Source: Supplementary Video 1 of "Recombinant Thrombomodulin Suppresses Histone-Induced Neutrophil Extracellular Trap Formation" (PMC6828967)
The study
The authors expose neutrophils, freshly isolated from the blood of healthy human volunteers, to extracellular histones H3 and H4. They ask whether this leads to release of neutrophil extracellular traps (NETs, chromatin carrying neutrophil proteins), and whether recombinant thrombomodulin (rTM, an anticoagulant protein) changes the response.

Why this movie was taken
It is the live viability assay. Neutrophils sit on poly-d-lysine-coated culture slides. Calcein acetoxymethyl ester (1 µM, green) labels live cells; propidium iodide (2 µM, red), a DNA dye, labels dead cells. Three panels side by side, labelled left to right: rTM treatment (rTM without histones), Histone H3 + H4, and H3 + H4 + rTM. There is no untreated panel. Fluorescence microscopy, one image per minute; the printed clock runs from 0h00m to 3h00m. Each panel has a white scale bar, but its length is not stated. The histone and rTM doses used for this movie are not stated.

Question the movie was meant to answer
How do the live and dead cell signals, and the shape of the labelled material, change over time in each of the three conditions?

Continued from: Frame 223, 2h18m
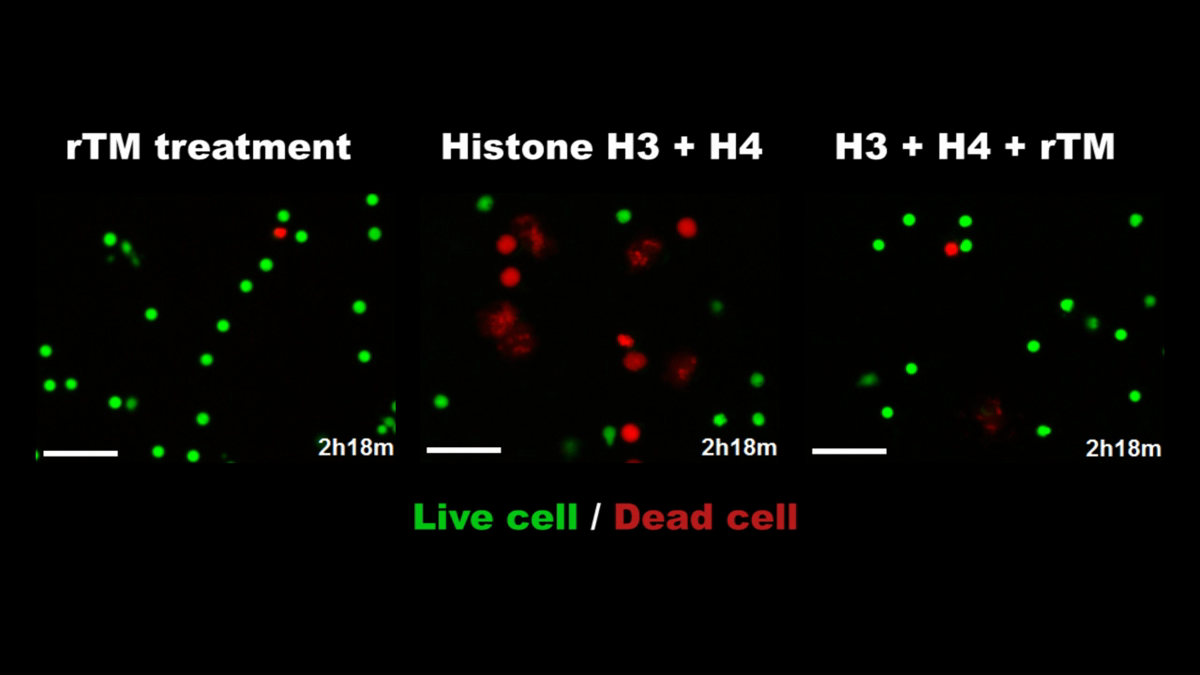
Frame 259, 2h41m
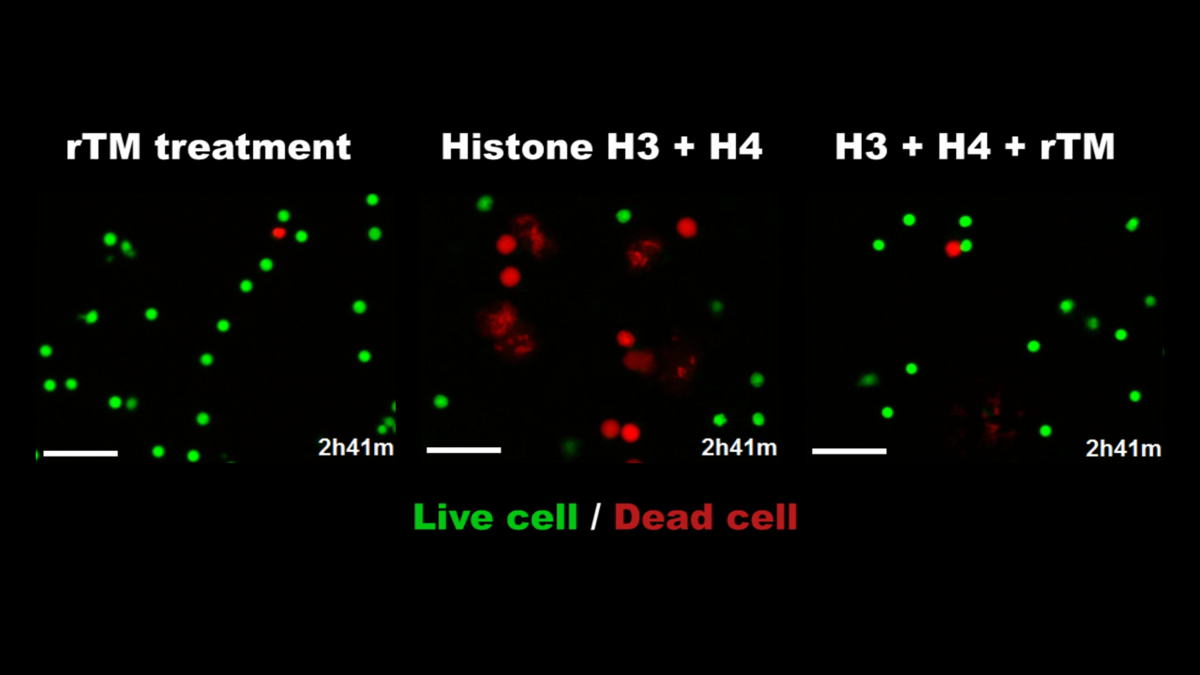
Under histones alone, killing continues past two hours. The tapered neutrophil beside the bright dead nucleus near the lower edge still holds calcein at 2h22m, then loses nearly all of it within about a minute and shows weak, diffuse propidium iodide by 2h26m. Brighter spots, probably nuclear lobes, stand out by 2h30m, then merge into a smooth disc by 2h41m, so swelling began within minutes of rupture. A dead nucleus farther up widens, dims and loses its round outline, while the neighbouring cloud thins into scattered patches.

With histones plus rTM, the cloud spreads into faint, separated fragments by 2h26m and then changes little; its chromatin has probably loosened and partly dispersed. The older dead nucleus beside a live cell grows by about a third over this interval and now looks like the smooth discs under histones alone, but no further cell dies.

With rTM alone, a neutrophil enters the field, touches a resident cell at 2h26m, then crawls several cell widths, turning repeatedly and trailing a tail by 2h41m. Vigorous motility is therefore still possible under rTM, with no sign of a steady gradient.

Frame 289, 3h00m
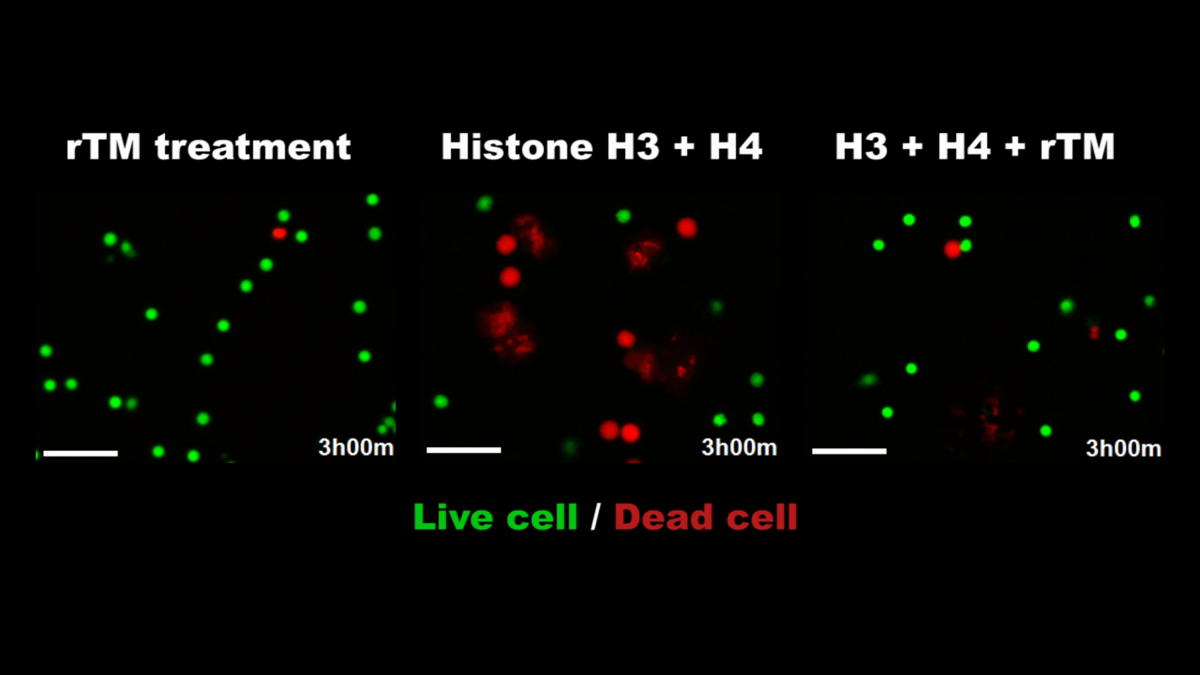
Neutrophils given histones plus rTM still die occasionally, so protection remains partial at three hours. A dim cell between two brighter ones holds calcein until about 2h53m, has almost lost it by 2h56m, and shows small, closely spaced propidium iodide spots by 3h00m. These are probably lobes of a still-condensed nucleus, repeating the sequence of leak first and DNA staining second. It is the third death there, against one with rTM alone and about a dozen with histones alone.

Under histones alone, no further cell dies, but the nucleus that was losing its round outline opens into an irregular, dim patch reaching toward the scattered cloud beside it. Several neighbours remain smooth discs, so lysis does not commit every nucleus to unfolding at the same pace.

With rTM alone, the crawler turns, trails a short tail and leaves the field by 2h53m, so its disappearance is not death. Overall, rTM probably acts mainly before membrane failure, perhaps by binding histones; whether the clouds are true NETs needs neutrophil-protein staining.

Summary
Human neutrophils begin with intact membranes, holding calcein and excluding propidium iodide, and many spread, crawl and re-round in all three conditions. Under histones alone, flattening becomes common by 0h14m. From 0h15m–0h16m cells lose calcein one at a time, and propidium iodide reaches their DNA within minutes. Histones probably permeabilise the membrane, as H4 does to neutrophils in other work (PMC7461478). Two cells stop leaking with over a third of their calcein left: one holds for an hour before dying, the other survives, perhaps by resealing.

Stained nuclei are compact at first. One opens into a cloud at 0h32m–0h34m; from about 0h50m others swell, several into smooth discs, and some become ragged clouds by 3h00m. Twelve cells die in the field, while eight keep calcein.

With histones plus rTM, only three deaths are clear: a slow leak that starts at 0h08m–0h13m, one at 1h38m–1h48m and one at 2h53m–3h00m. The second opens its chromatin from 2h07m, and the first slowly swells into a disc. With rTM alone, one cell dies by 1h56m, its DNA staying compact. rTM probably acts mostly before membrane failure, perhaps by binding histones.

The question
The movie clearly answers how live and dead signals change in these fields. With rTM alone, nearly all cells keep calcein. With histones alone, calcein loss and DNA staining spread across more than half the cells, and stained DNA changes from compact spots to discs and clouds (0h34m, 1h11m, 3h00m). With histones plus rTM, most cells survive, but one dead cell releases a dispersed cloud (3h00m).

It answers the larger question only partly. The clouds are NET-like, but no neutrophil protein is stained, and staining before expansion fits both lysis followed by swelling and calcium-driven NET formation. One small field per condition, unstated doses and no untreated panel limit the comparison.

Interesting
First, membrane failure comes before visible chromatin spreading, by about 15 minutes to over an hour. PMA-induced NETs swell first, but ionophore-induced NETs stain first (PMC5423591), and H4 induces NETs through calcium and PAD4 in other work (PMC8128235). Discs also settle near one size, and one then opens within two minutes, as if an envelope gave way. I am confident of the order, not the mechanism. Test: image a membrane-permeant DNA dye, a lamin marker, citrullinated histone and elastase, with PAD4 or elastase inhibitors.

Second, all three deaths with histones plus rTM strike cells that looked dim or broad at the first frame; none of the eleven that began bright dies, against twelve of nineteen under histones alone. rTM may protect healthy cells almost fully while those already damaged still die. My confidence is moderate, with few cells. Test: pre-score cell health and add untreated controls.

Third, deaths seem clustered under histones alone: the whole column containing the first deaths dies, while a group near the opposite lower edge survives. Histones from released chromatin might injure neighbours, or local dose might differ. My confidence is low. Test: spatial statistics over many fields, with histone-blocking antibody.

Fourth, flattening under histones alone, about a fifth more area per cell by 0h14m and absent with rTM, precedes calcein loss there. It could reflect calcium entry before rupture. I am moderately sure of the timing. Test: combine a calcium reporter with shape tracking, with and without extracellular calcium.

